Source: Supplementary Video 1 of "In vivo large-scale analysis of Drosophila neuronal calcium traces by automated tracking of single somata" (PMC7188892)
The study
The authors image the cell body layer of the mushroom body, an olfactory memory centre, in living adult female Drosophila with a spinning-disk confocal microscope, and develop software to follow single cell bodies and measure their calcium signals during odour exposure.

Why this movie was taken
It shows the raw data as volume renderings, before tracking. Kenyon cells (the mushroom body neurons) co-express nuclear NLS-mCherry (red, left) and the calcium sensor GCaMP6f (green, right; brighter when calcium rises). Each row is one fly: naïve (top), unpaired control (odour and electric shock given separately; middle), paired conditioning (odour given together with shock; bottom). Trained flies were imaged about 24 h after training. The label 'OCT' at the top right of a row marks delivery of the odour octanol (5 s pulse in the protocol). Each stack has 45 planes, 1.5 µm apart, acquired every 0.9 s; the imaged volume is about 41 x 83 x 68 µm. The movie has 31 frames; no clock or scale bar is visible, and the interval between movie frames is not stated.

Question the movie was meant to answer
What do the nuclear and calcium signals look like across the imaged volume over time, with and without odour, in each fly?

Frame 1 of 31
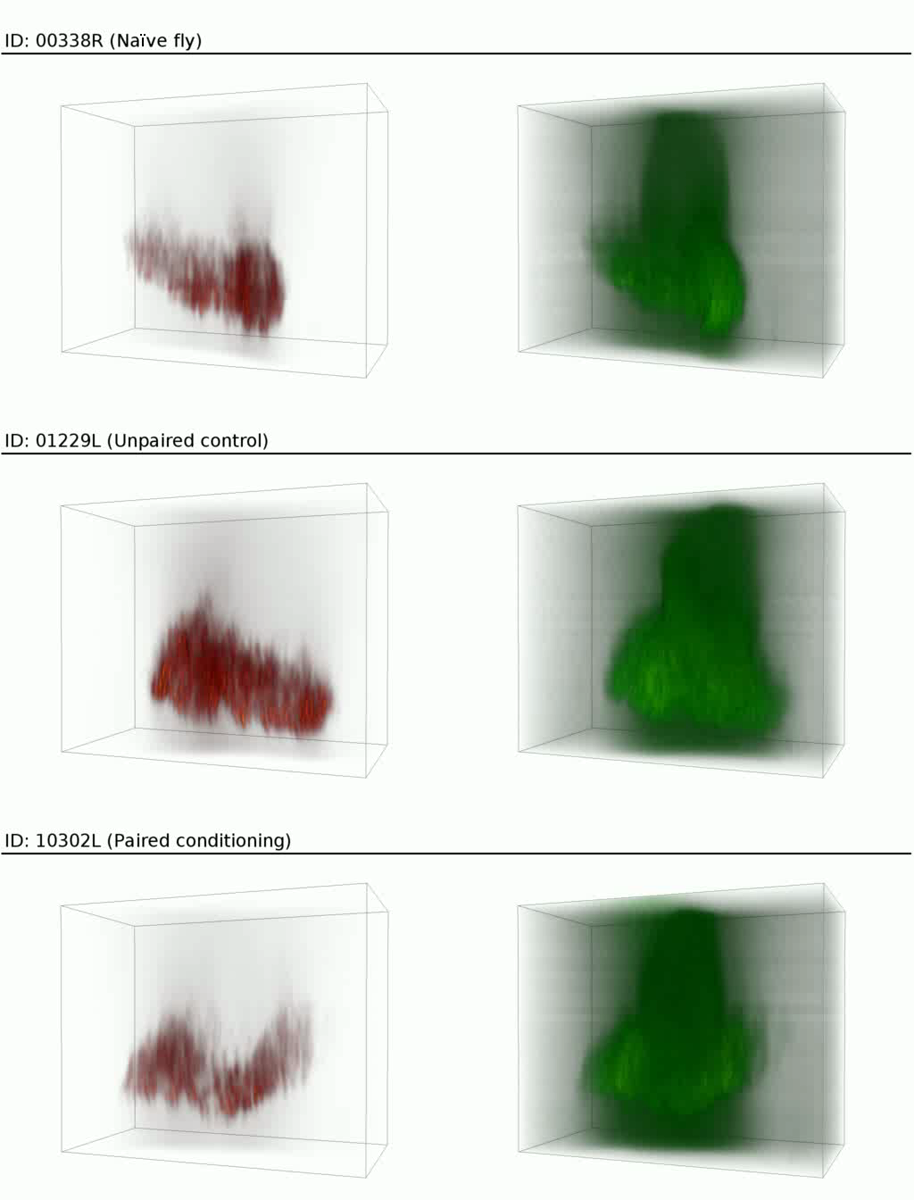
The Kenyon cells here are at rest: no OCT label is on in any row, so this frame gives the baseline before odour. Their nuclei, marked by NLS-mCherry, pack into a curved cortical sheet in each fly. GCaMP6f fills the cytoplasm, so it shows the same cell-body layer plus a dimmer column without nuclei on one side, probably calyx neuropil where the dendrites lie, stretched by out-of-focus light along the imaging axis.

Normally, odour activates receptor neurons, then antennal-lobe projection neurons, which excite Kenyon cell dendrites in the calyx. Each Kenyon cell samples only a few inputs and needs several active together, and the APL neuron feeds back inhibition, so in other work an odour drives only a small fraction of cells. Calcium entering during depolarisation and spiking brightens GCaMP6f in those somata. Pairing odour with shock recruits dopamine neurons that modify Kenyon cell output synapses in the lobes; the experiment asks whether a trace of training also reaches the somata a day later.

GCaMP6f is already uneven, with brighter patches in the cell-body layer of all three flies. That could reflect resting calcium, sensor expression or cell density. One frame cannot separate these, and differences between single flies cannot be assigned to training.

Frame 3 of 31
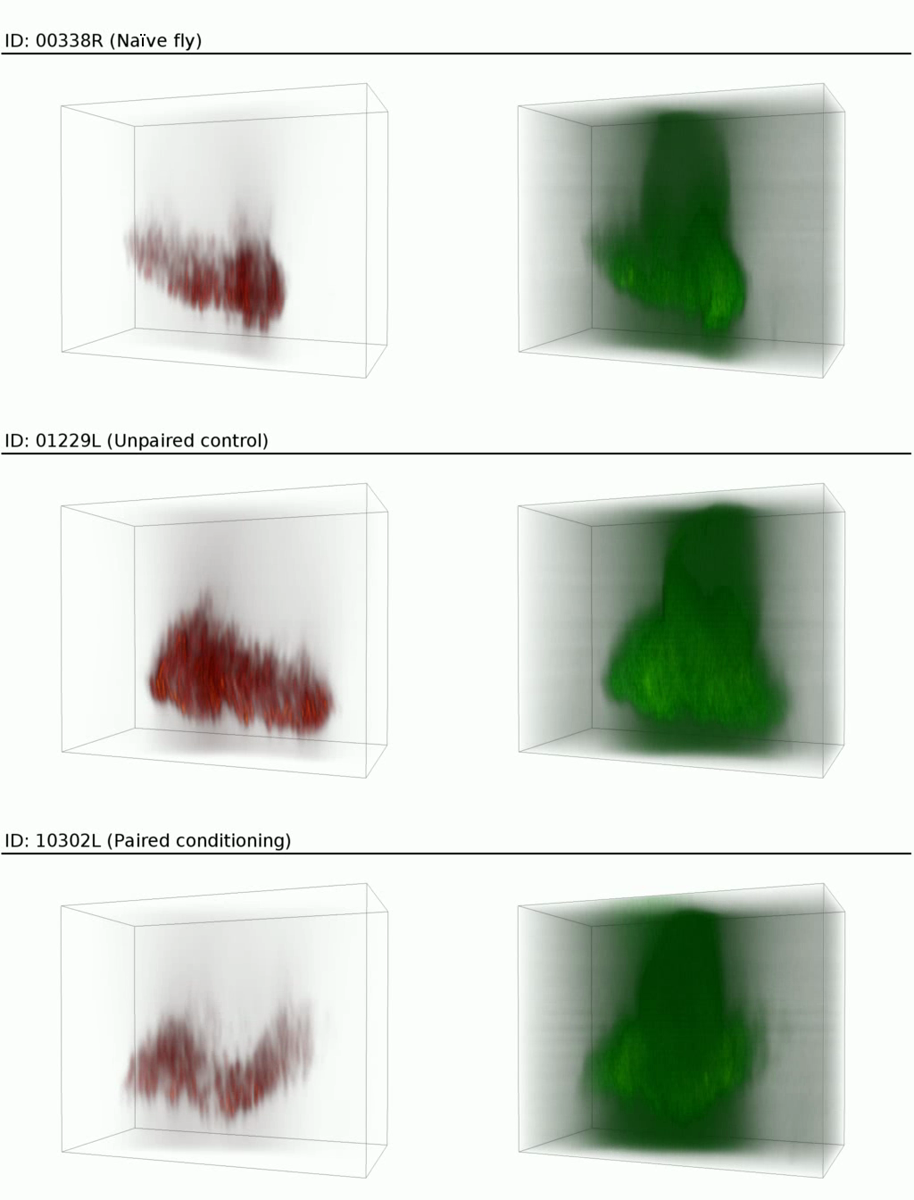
The Kenyon cells stay at rest. No odour label has come on in any row, and GCaMP6f shows no rise across the cell-body layer that stands out from frame-to-frame variation. The brighter patches keep their places in all three flies, so they are probably lasting differences in sensor level, cell packing or resting calcium rather than brief bursts of firing. In other work, Kenyon cells spike rarely without odour, because their threshold is high and background projection-neuron input seldom coincides on one cell. A quiet baseline fits that, although sparse transients in single somata could be lost in this rendering. In the unpaired fly, the somata beside the dim column look slightly more distinct, but the change is too small to call activity.

The NLS-mCherry nuclei hold their arrangement, so the tissue has barely moved. That matters because a soma shifting position could mimic a calcium change.

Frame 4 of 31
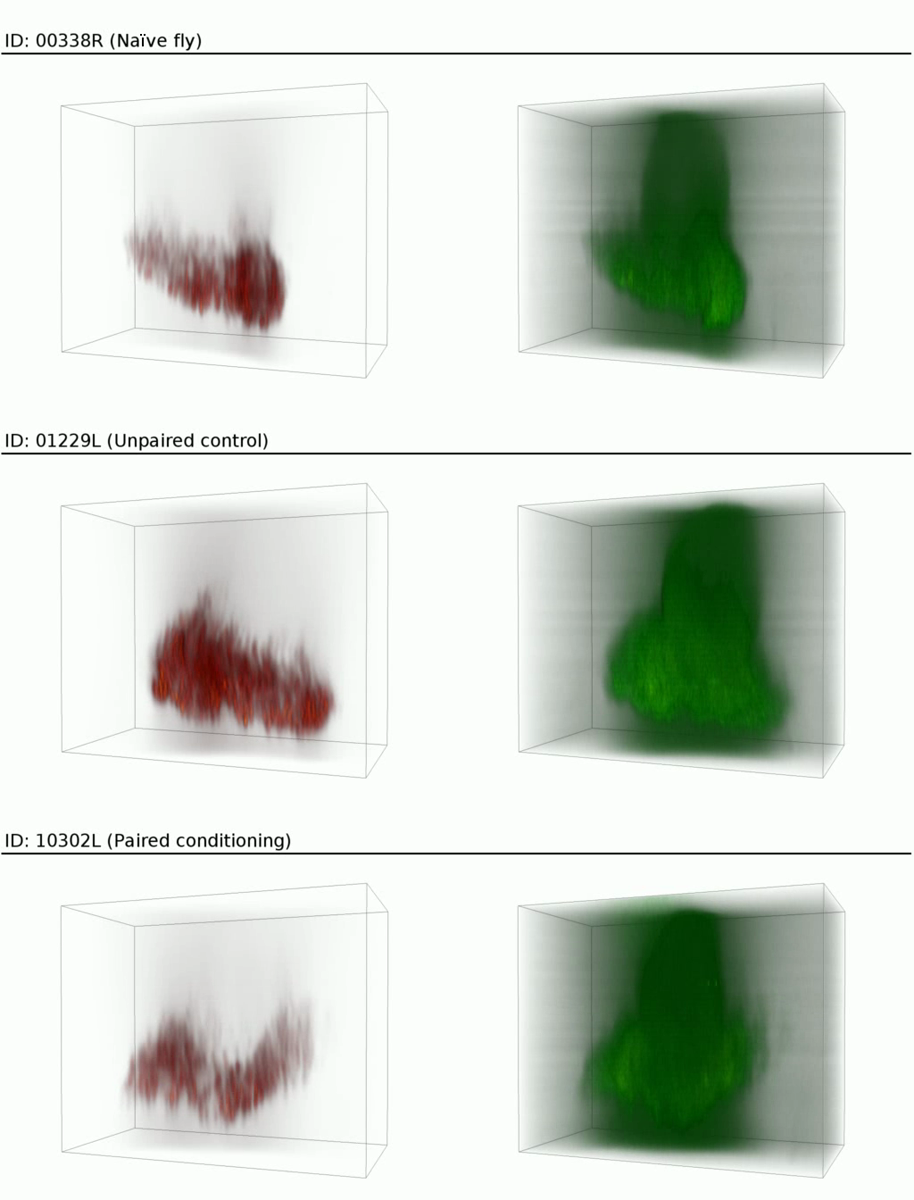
The Kenyon cells are still at baseline in all three flies: no OCT label is on, and GCaMP6f shows no rise that spreads through the cell-body layer or clearly picks out a group of somata. Small differences in the brighter patches, including a slightly brighter one in the naïve fly's densest somata, are within frame-to-frame variation. The faint extra distinctness noted earlier in the unpaired fly has not grown into a transient, which weakens any reading of it as activity.

The NLS-mCherry nuclei keep their arrangement, apart from a very slight shift at one edge of the unpaired fly's sheet, probably small brain movement. Because this nuclear signal does not depend on calcium, it lets each soma be located even when the cell is silent. The steady calyx-side column likewise gives no sign of strong, synchronous input to the dendrites, though blur there could hide weak or local activity.

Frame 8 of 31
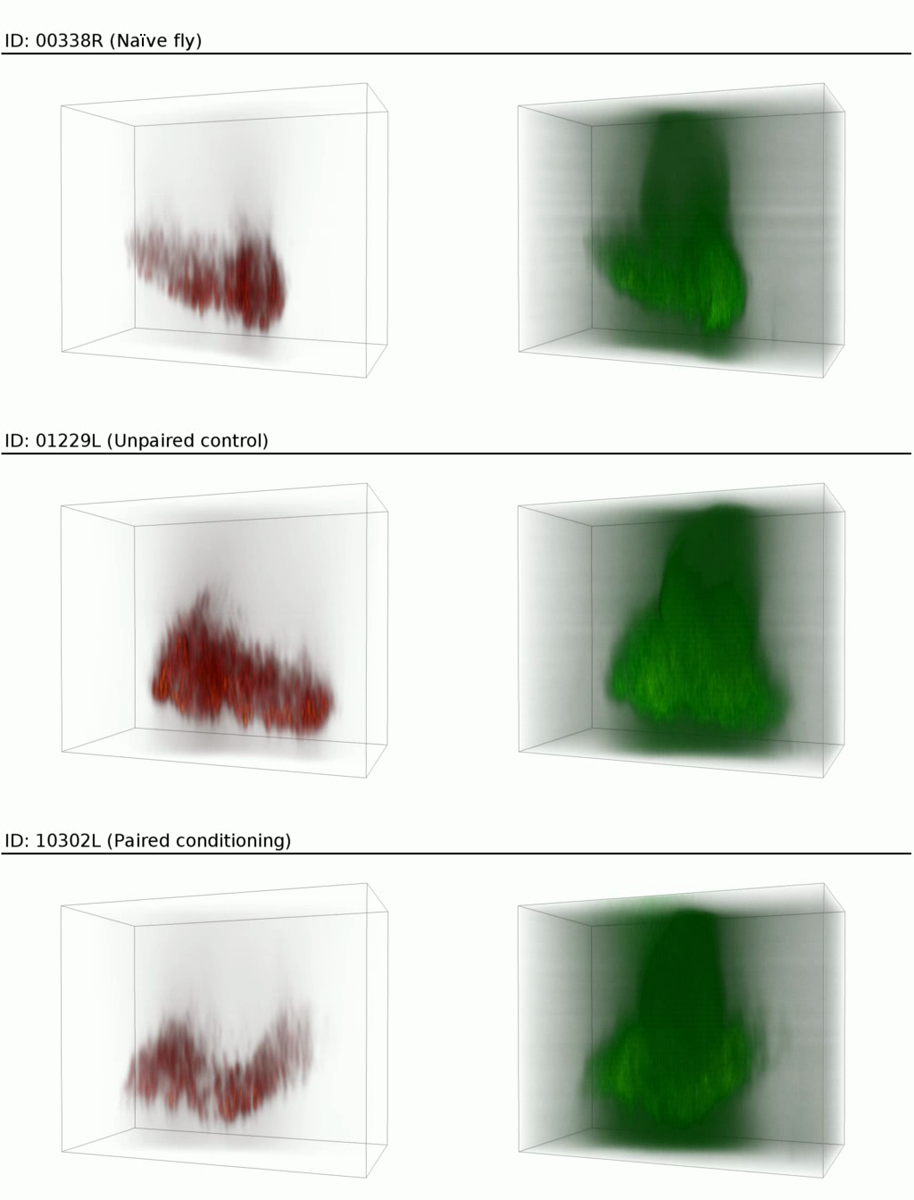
The Kenyon cells remain at rest in all three flies. No OCT label has appeared, and GCaMP6f shows no sustained rise in the cell-body layer or the calyx-side column. The somata of the unpaired fly look marginally brighter in places, but the difference is no larger than the fluctuation between neighbouring frames, so it is not evidence of firing.

The longer quiet stretch strengthens the view that the lasting bright patches are not brief calcium transients, although it still cannot separate resting calcium from sensor level or cell packing. GCaMP6f also shows no obvious steady dimming, so bleaching has not visibly eroded this baseline, against which an odour response can be judged. The NLS-mCherry nuclei keep their arrangement, so the same somata can probably be followed into the odour period.

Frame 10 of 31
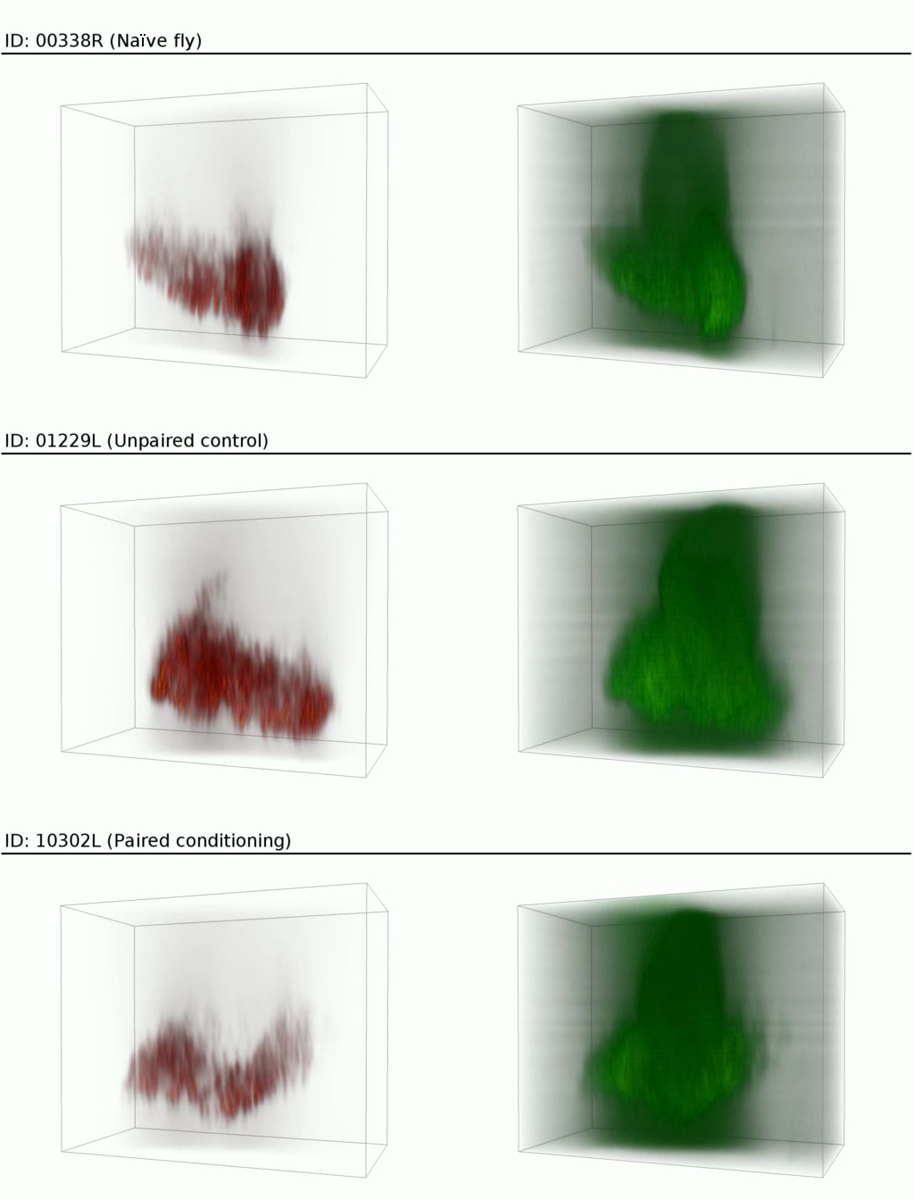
The Kenyon cells stay at rest, with no OCT label in any row, but the brain has moved slightly, most visibly in the unpaired and naïve flies. In the unpaired fly, a wisp of NLS-mCherry at the calyx-facing edge of the nuclear sheet changes shape and reaches farther out over successive frames, while most of the sheet holds its place. Nuclei do not migrate on this timescale and mCherry does not report calcium, so this is probably tissue motion, from breathing-like pumping or muscle contraction, shifting planes while each stack is being collected.

The naïve fly's nuclei also extend a little farther along the imaging axis, and the GCaMP6f patch in its densest somata is redistributed rather than clearly brighter. Because both markers change there together, displacement explains it better than firing. The paired fly's thinner sheet shifts slightly along the same axis too, the opposite way, with no GCaMP6f change. The earlier view that the nuclei are essentially still needs this small qualification: somata must be tracked through local shifts before their calcium can be compared.

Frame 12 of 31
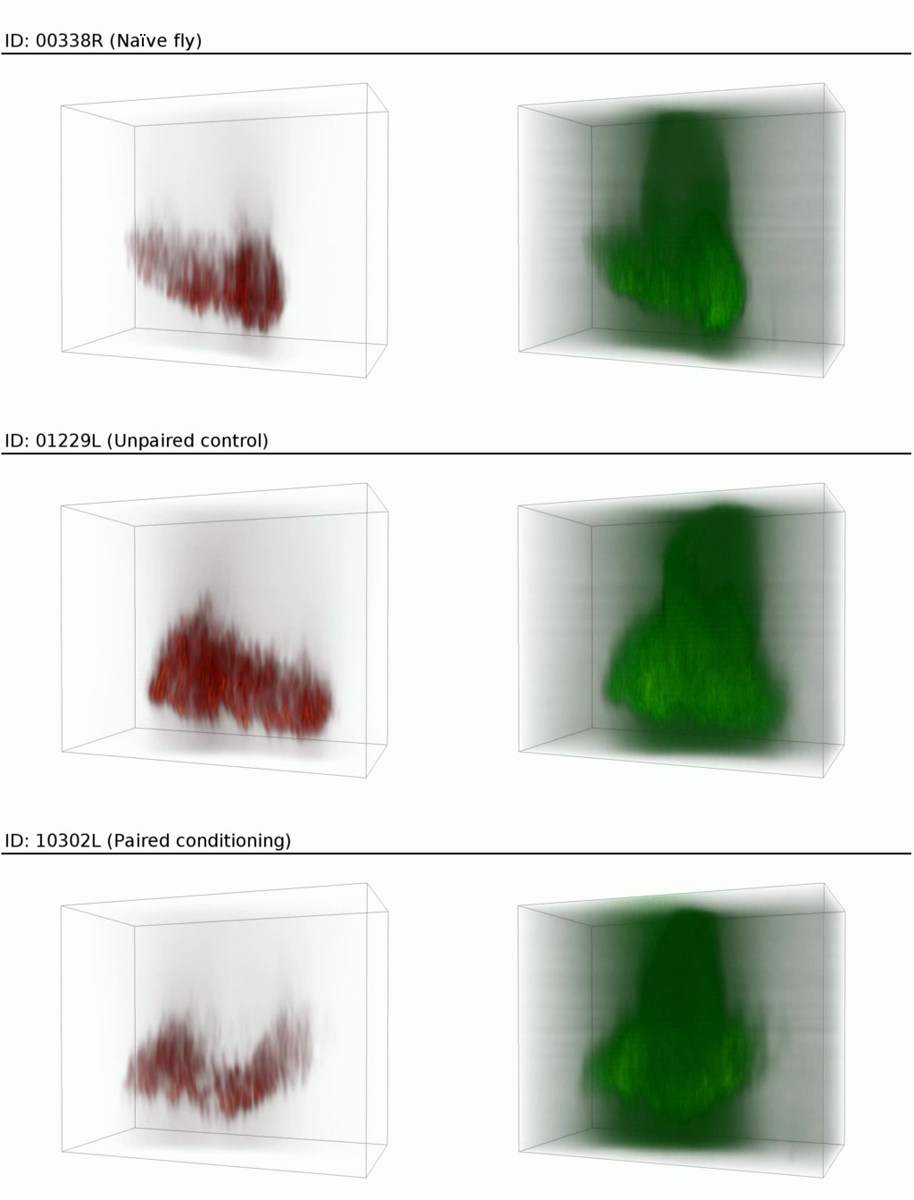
The Kenyon cells remain at baseline, with no OCT label in any row, while the displaced tissue in two flies settles back. In the unpaired fly, the wisp of NLS-mCherry at the calyx-facing edge shortens over successive frames to a small peak, and the flank of the GCaMP6f column above it changes outline too. As the wisp retracts, the whole nuclear sheet slides sideways by a fraction of a soma. In the naïve fly, the densest nuclei pull back slightly along the imaging axis.

This reversal supports the earlier reading of elastic brain movement: displaced nuclei can return in a few volumes, whereas cell migration or loss would not look like this. Pumping or muscle contraction is the probable cause, but neither is visible. Part of the wisp may be distortion, since planes within one stack are taken at different moments.

GCaMP6f in the somata shows no rise beyond ordinary fluctuation, and the paired fly is essentially unchanged. The movement therefore came and went without evident Kenyon cell firing, although sparse single-cell transients could be hidden.

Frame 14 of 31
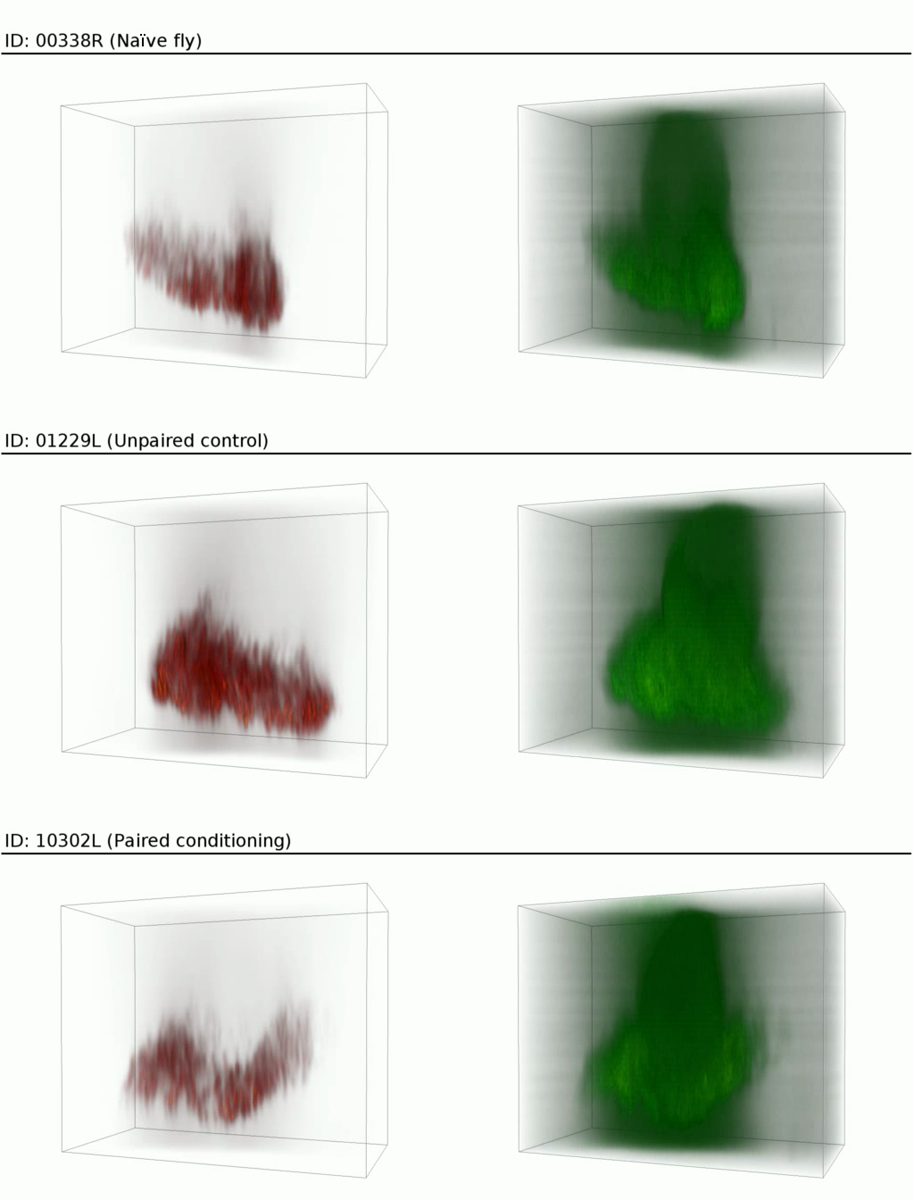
The Kenyon cells are still at baseline, with no OCT label in any row and no GCaMP6f rise in the somata or calyx-side column beyond ordinary fluctuation. What changes is the position of the unpaired fly's brain: its nuclear sheet slides sideways as a unit, back to about where it lay before the recent displacement, and the GCaMP6f cell-body layer appears to move with it. The stepped flank of the column smooths out, which fits distorted tissue relaxing.

A near-rigid shift differs from the earlier local wisp, but its return points to the same elastic movement rather than a steady drift. Pumping or a small movement of the fly could cause it. It leaves neighbouring somata in almost the same arrangement, so they could still be matched by relative position. Brightness measured at a fixed point would instead mix in signal from adjacent cells, giving a false calcium change.

The naïve and paired flies show only minor changes at the edges of their nuclear sheets, so their baselines remain quiet.

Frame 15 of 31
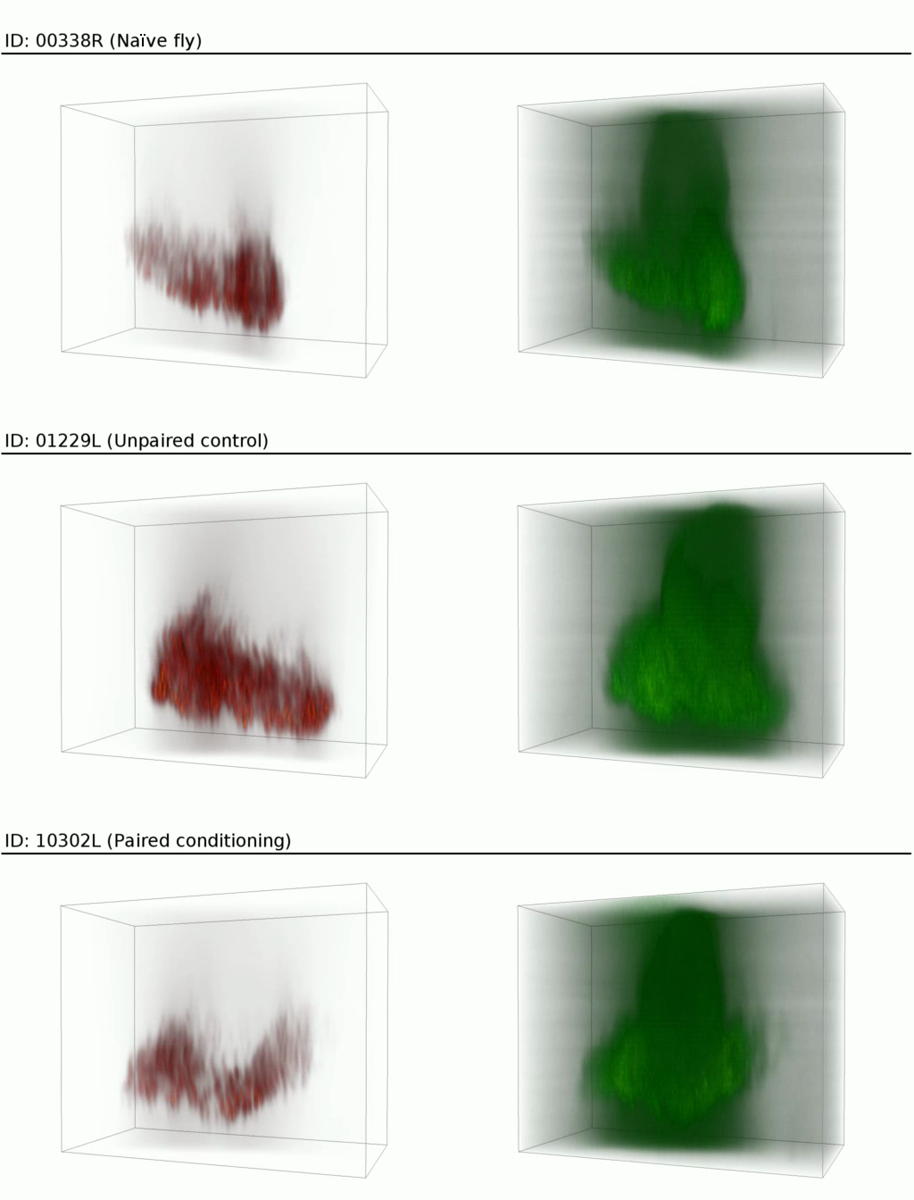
The Kenyon cells are still at baseline. No OCT label is on in any row, and GCaMP6f shows no rise in the cell-body layer or calyx-side column that exceeds the flicker between neighbouring frames. The slight differences in the bright somata of the naïve and paired flies are of that size, so they are not evidence of firing.

In the unpaired fly, the nuclear sheet keeps the sideways position it had returned to, but the NLS-mCherry peak at its calyx-facing edge begins to reach out a little again. The sheet as a whole is therefore steady over this step while that edge is not, which fits a small movement that repeats better than one that has settled. Because the GCaMP6f layer stays quiet through it, this motion again occurs without evident firing. A GCaMP6f rise without a matching NLS-mCherry change would be the safer sign of calcium.

